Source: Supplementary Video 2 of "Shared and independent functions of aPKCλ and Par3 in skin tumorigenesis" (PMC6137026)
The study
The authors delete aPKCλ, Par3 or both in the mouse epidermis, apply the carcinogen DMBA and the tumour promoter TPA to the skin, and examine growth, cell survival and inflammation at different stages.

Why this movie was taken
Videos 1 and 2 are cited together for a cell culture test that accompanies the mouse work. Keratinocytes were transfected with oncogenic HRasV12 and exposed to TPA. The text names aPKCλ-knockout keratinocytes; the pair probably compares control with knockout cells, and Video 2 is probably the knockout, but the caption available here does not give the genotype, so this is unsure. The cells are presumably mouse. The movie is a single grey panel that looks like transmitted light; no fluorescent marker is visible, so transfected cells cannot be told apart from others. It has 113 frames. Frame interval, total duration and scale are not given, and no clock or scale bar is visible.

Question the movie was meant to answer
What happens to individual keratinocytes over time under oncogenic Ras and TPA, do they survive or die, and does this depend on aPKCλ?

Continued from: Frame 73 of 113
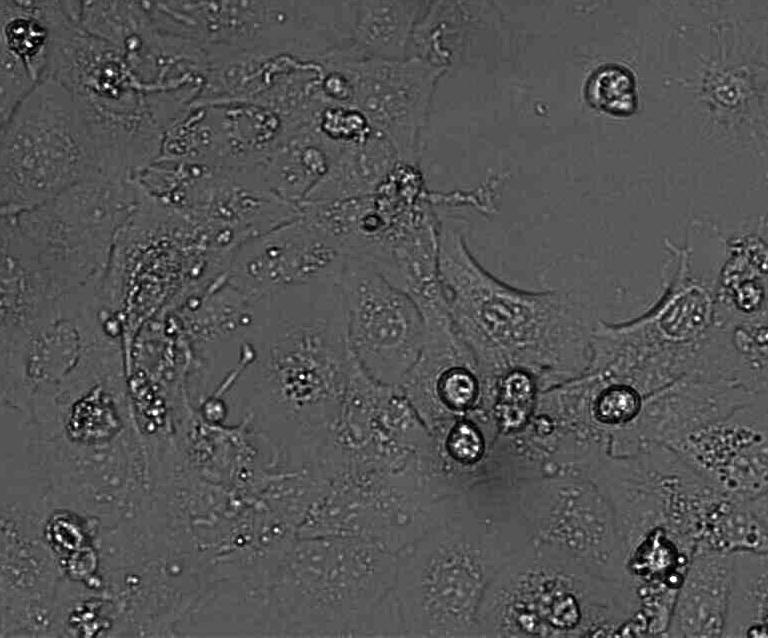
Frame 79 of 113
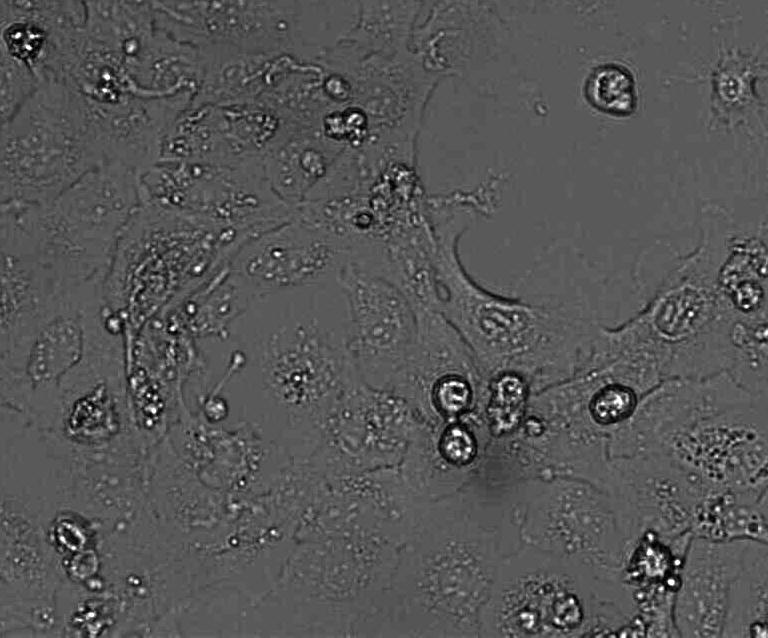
Contraction still pulls on the bare area's margin, but the long-armed keratinocyte seems to be turning back to protrusion. Its taut arc becomes shallower and ragged, the remnant of its arm merges into a broader base, and by the current frame a very faint margin lies out on the bare surface ahead of it. A thin lamellipodium, probably Rac-driven, would explain this, so losing the anchor has neither killed nor immobilised the cell. Its neighbour does the opposite: its concave edge draws in further and steepens into a smooth, dark arc.

The far cell gains contrast around its nucleus, and its radiating lines become distinct spikes, most likely retraction fibres left as the cytoplasm draws inward. This revives the rounding idea I had weakened, though the cell is still spread.

The cluster across the bare area holds two strongly refractile lobes, and small beads now sit just outside it, as if apoptotic bodies are being released. The stalled sphere and its partner keep intact, refractile rims, without blebbing or dividing. The dead pair remains lumpy.

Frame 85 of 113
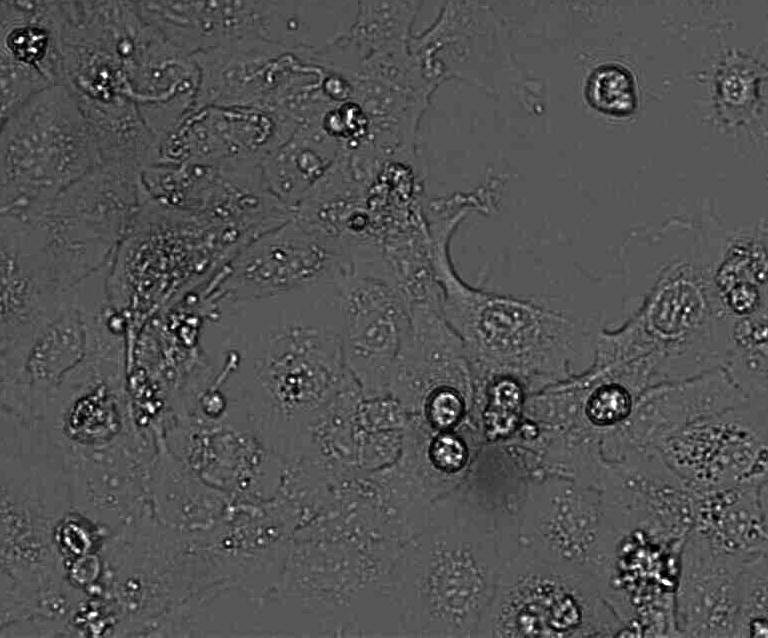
A small keratinocyte or cell portion deep in the sheet, beside the granular cell, now contracts abruptly and may be starting to die. Its low, granular cytoplasm draws into finger-like strands by frames 82–83, bunches together at 84, and is a bright, lumpy cluster by 85. Actomyosin contraction after loss of adhesion would explain strands first and compaction last, with apoptotic blebbing the likely next step; retraction of a living cell or its process remains possible, since blebs can be reversed. Nearby, the knobbed strand's bent extension disappears by frame 83, perhaps as a tether releases.

Near the sheet's lower corner, a beaded corpse loosens from a compact mass into spreading beads, consistent with continuing breakdown.

The long-armed cell continues its return to protrusion: a faint, scalloped margin now lies well out over bare substrate ahead of it, probably a lamellipodium, and only a short arc remains at its flank. Its neighbour deepens its own arc, whose upper horn reaches the frayed strand stuck to the substrate beside the beaded remnant. The far cell's spikes fade without rounding. The stalled sphere and its partner keep intact rims.

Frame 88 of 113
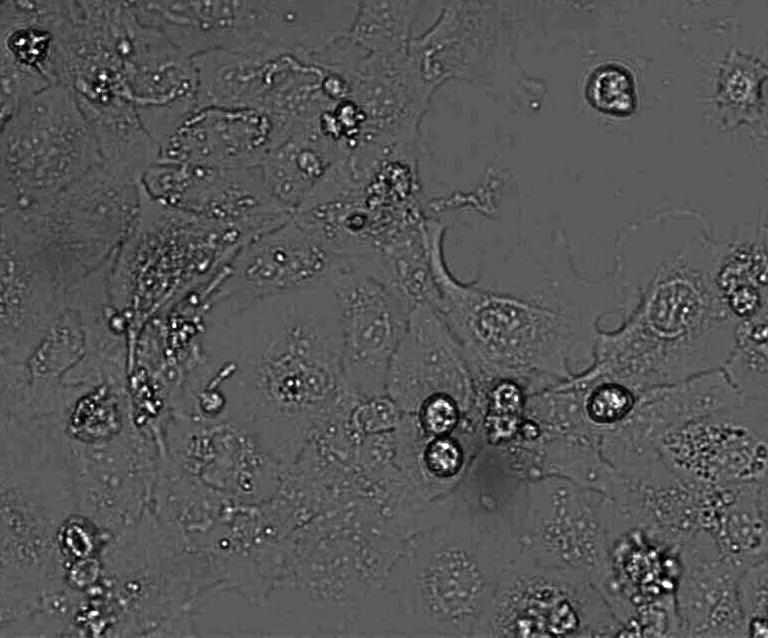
The small keratinocyte or cell portion beside the granular cell keeps deforming after its abrupt contraction, which strengthens the case for apoptotic blebbing. Its coarse lumps give way to finer beads by frame 86, and these rearrange in every frame without respreading. Cycles of cortical contraction and bleb formation would explain this; breakup into apoptotic bodies may follow, but no fragments have clearly separated yet.

The beaded corpse near the sheet's lower corner now throws out pale, blurred lobes while its dark rim thins. Lobes that turn pale as they enlarge suggest water entry, so its membrane may be failing.

The long-armed keratinocyte pushes its faint, scalloped margin farther onto bare substrate, supporting the lamellipodium reading, and keeps only a small hooked arc beside its nucleus. Its neighbour pulls its upper horn away from the frayed strand. That strand has stayed fixed since long before this contraction, while the cells beside it drew back, so it is probably a piece of cell margin still stuck to matrix; a narrow gap now separates it from the sheet, although a link too thin to see could remain. The stalled sphere and its partner shift slightly together with intact rims, so they are probably only weakly anchored.

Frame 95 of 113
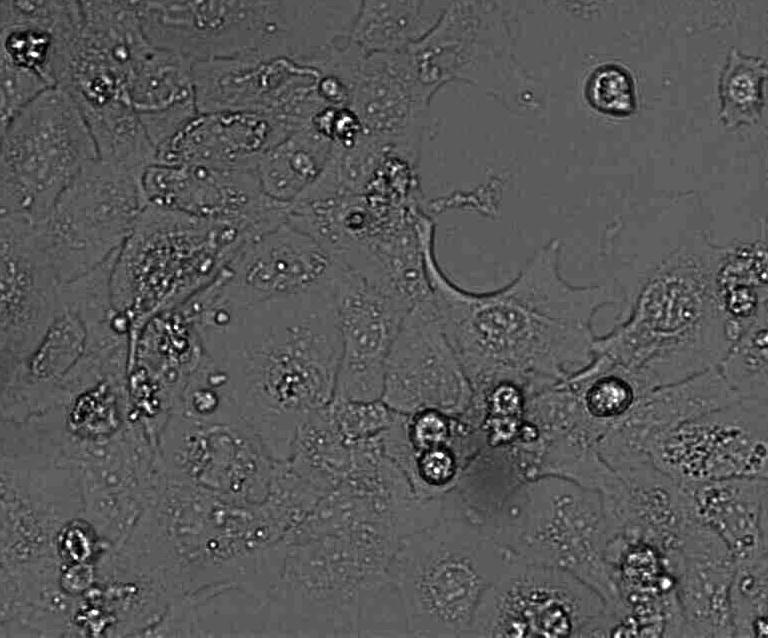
The small keratinocyte or cell portion beside the granular cell stays lumpy and does not respread, and small beads come off its edge around frames 88–92, fitting release of apoptotic bodies. A larger bright bead moves outward from about frame 91 and ends clear of the cluster, but it lay beside this spot long before the contraction, so it is debris let loose rather than a fragment of this cell. The knobbed strand nearby shortens and its knob is left as a separate bead.

The beaded corpse near the sheet's lower corner loses much of its dark rim and becomes a pale, granular mass. Because other rounded bodies keep their rims, a focus change is unlikely; leakage through a failed membrane would explain it.

The stalled sphere itself destabilises: it becomes narrower, loses its smooth rim and carries small side lumps by frame 95. Renewed cortical blebbing would explain this, but because its partner smoothed after a beaded phase, death is not certain. The partner stays round.

The long-armed cell's neighbour still contracts, its arc deepening toward a semicircle, but the arc now ends at a new pointed corner, probably a fresh adhesion resisting that tension. The far cell draws into a smaller, angular shape between a few corners.

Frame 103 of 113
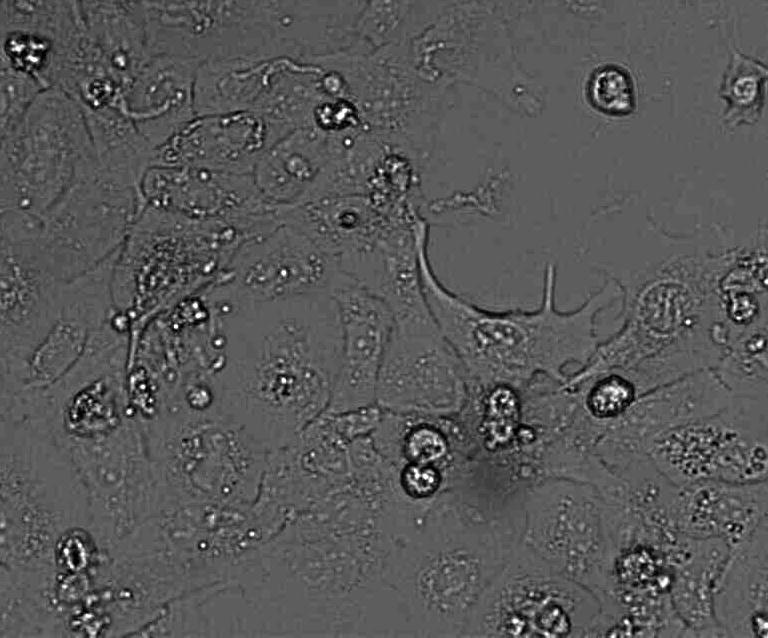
The long-armed cell's neighbour keeps contracting faster than its newest anchor lets go. The pointed corner beside its arc narrows from a broad triangle to a thin, straight spike by frame 99–101 and then holds, while the cell edge behind it draws back and its nucleus shifts slightly away from the bare area. This is probably a retraction fibre, with an adhesion at its tip, which supports the corner having been an anchor. Beyond the spike, the cell pushes scalloped lobes toward the formerly armed cell, so protrusion continues locally; that cell keeps a faint margin far out on the bare surface.

The stalled sphere swells and regains a smooth rim by frames 99–100, so its lumpy phase did not end in breakup. Bleb retraction is possible, but paler, uneven contents could also mean osmotic swelling. Its partner then shrinks slightly and becomes coarsely granular.

The cluster beside the granular cell condenses into a smaller, compact mass and leaves beads behind, strengthening the case for apoptotic fragmentation. The refractile cluster across the bare area also stays lobed with a bead beside it. The frayed strand by the beaded remnant stays put, presumably still stuck to matrix.

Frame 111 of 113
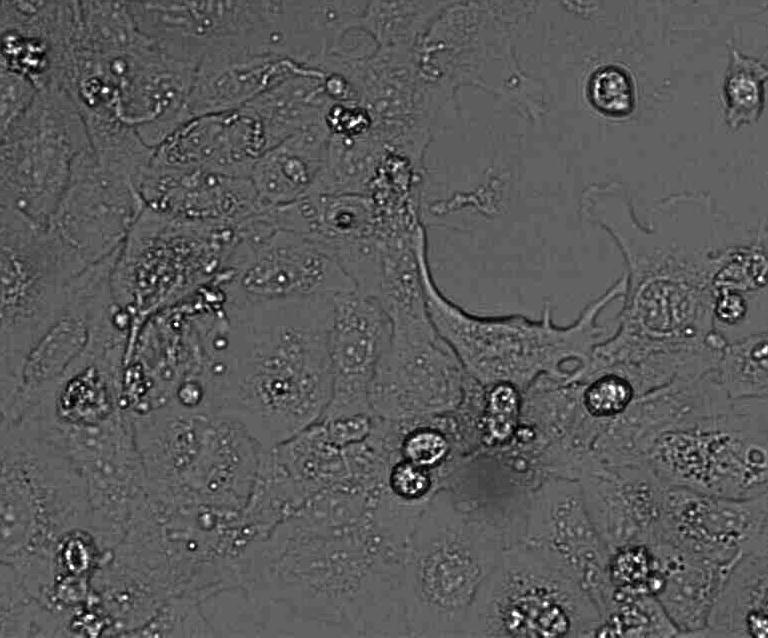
Tension still reshapes the long-armed cell's neighbour, and its nucleus now changes too. Its spike shortens in steps to a nub, so the retraction fibre is probably releasing or being reabsorbed. The scalloped lobes beyond it give way to a tapered corner against the formerly armed cell. From about frame 106, its sharply outlined nucleus blurs into a granular zone, while the adjoining cell's nucleus stays clear, so defocus alone is unlikely. Thickening cytoplasm could mask it; nuclear envelope breakdown before mitosis is possible, but I see neither rounding nor a chromosome plate.

The formerly armed cell extends faint lobes far onto the bare surface, probably by lamellipodial growth. The far cell contracts into a denser, narrower body but keeps its corner attachments.

The cluster beside the granular cell shifts toward the branched strand and loosens into a string of beads, consistent with continuing apoptotic fragmentation. The rounded pair tilts, and the stalled sphere becomes a paler oval, but both keep refractile rims, so neither member's fate is settled.

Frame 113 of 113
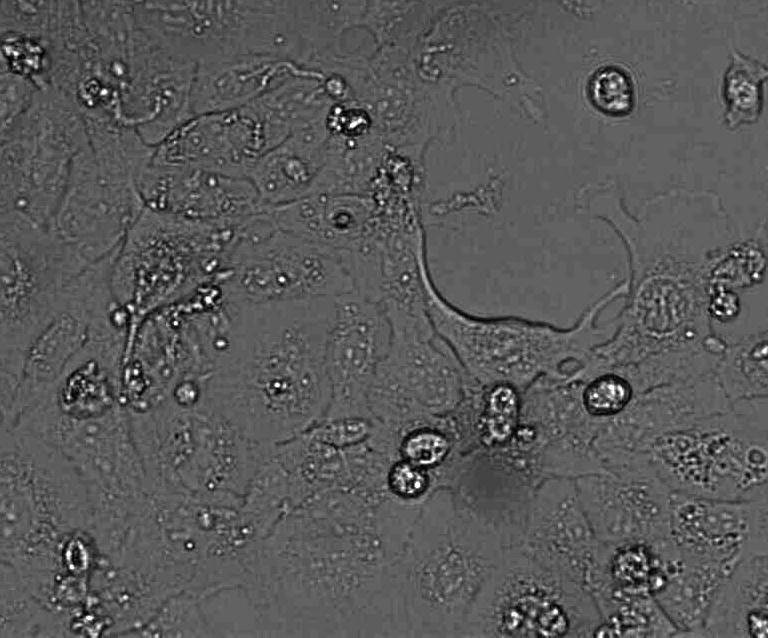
The long-armed cell's neighbour finishes clearing its failed anchor. The spike shrinks to a nub at frame 112 and is gone by 113, leaving a smooth taut edge, so the retraction fibre has probably released or been reabsorbed. The nucleus remains a granular zone, and with no rounding or chromosome plate, mitosis gains no support. The formerly armed cell keeps a thin margin over bare substrate, one lobe fading as its broader front becomes a more continuous arc, probably a lamellipodium still remodelling. The cluster beside the granular cell remains a string of beads without respreading.

The rounded pair still has refractile rims, so both fates stay unresolved at the end. Across the movie, one cell probably died by apoptosis followed by secondary necrosis, two further cells or cell portions contracted into blebbing clusters that never respread, and one body already beaded at the start lost much of its rim late on. Most flat cells persisted, and I saw no completed division. Without a matched control, time scale or transfection marker, none of this can be assigned to Ras, TPA or aPKCλ.

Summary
Keratinocytes stay spread when matrix and cell contacts balance actomyosin tension. Active Ras and TPA can disturb this balance, but the movie cannot show which cells carry Ras. Most cells stayed flat while their edges moved. One rounded by frame 7 and kept a rounded form to the end. An already rounded cell blebbed from 24, grew a clear balloon at 29–30 and lost it by 31–34, probably apoptosis followed by membrane failure. A cell or cell portion beyond the bare area drew together from 35–36, rounded by 57, became strongly refractile and lobed by 73 and never respread. Another contracted at 82–85 and probably fragmented by 113. A body already beaded at frame 1 turned pale between about 84 and 97, probably leaking.

The bare area widened under tension although cells protruded locally. The cell beside the beaded bodies lost its long arm (49–73) and then advanced a thin margin; its neighbour contracted into a deep arc, formed a spike at 97–101 and cleared it by 113.

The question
Partly for cell fate; not at all for aPKCλ. Most flat keratinocytes survived the recording. One cell probably died (24–34), and two other cells or cell portions probably did (from 35 and from 82). Beaded bodies present at frame 1 suggest earlier deaths, but some later smoothed, so counting them all as corpses would overstate death. The rounded pair was unresolved at 113, and I saw no completed division. The companion movie, sampled through its length, shows fewer dark-rimmed rounded cells and no comparable collapse that I could see, but neither genotype is stated, and its focus and cell density differ, so it is not a matched control. With no transfection marker, death dye or time scale, the frames cannot show whether the surviving or dying cells expressed Ras, or whether aPKCλ changed their fate.

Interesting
1. Three beaded bodies became smooth, refractile spheres: the isolated one, the stalled sphere's partner and one beside the collapsed cell (between 43 and 65). They may be living, detached cells withdrawing blebs, or dead cells swelling as blebs merge. Smoothing is clear; viability is unknown. Image annexin V, a membrane-impermeant dye and a caspase-3 reporter, then test whether they reattach.

2. Two deaths took different forms: one cell ballooned and faded within about ten frames, another stayed a compact, refractile cluster for more than seventy. In other cells gasdermin E cleavage decides between ballooning and break-up into apoptotic bodies [PMC5216131]; whether that applies here is a guess. Compare gasdermin E knockdown with a permeability dye, in both genotypes.

3. The stalled sphere stayed rounded from frame 7, turned lumpy at 94–95, then swelled and paled by 100. Mitotic arrest, or detachment without completed death, could explain this; confidence in either is low. Histone-H2B and cyclin B reporters would separate them, with a known frame interval.

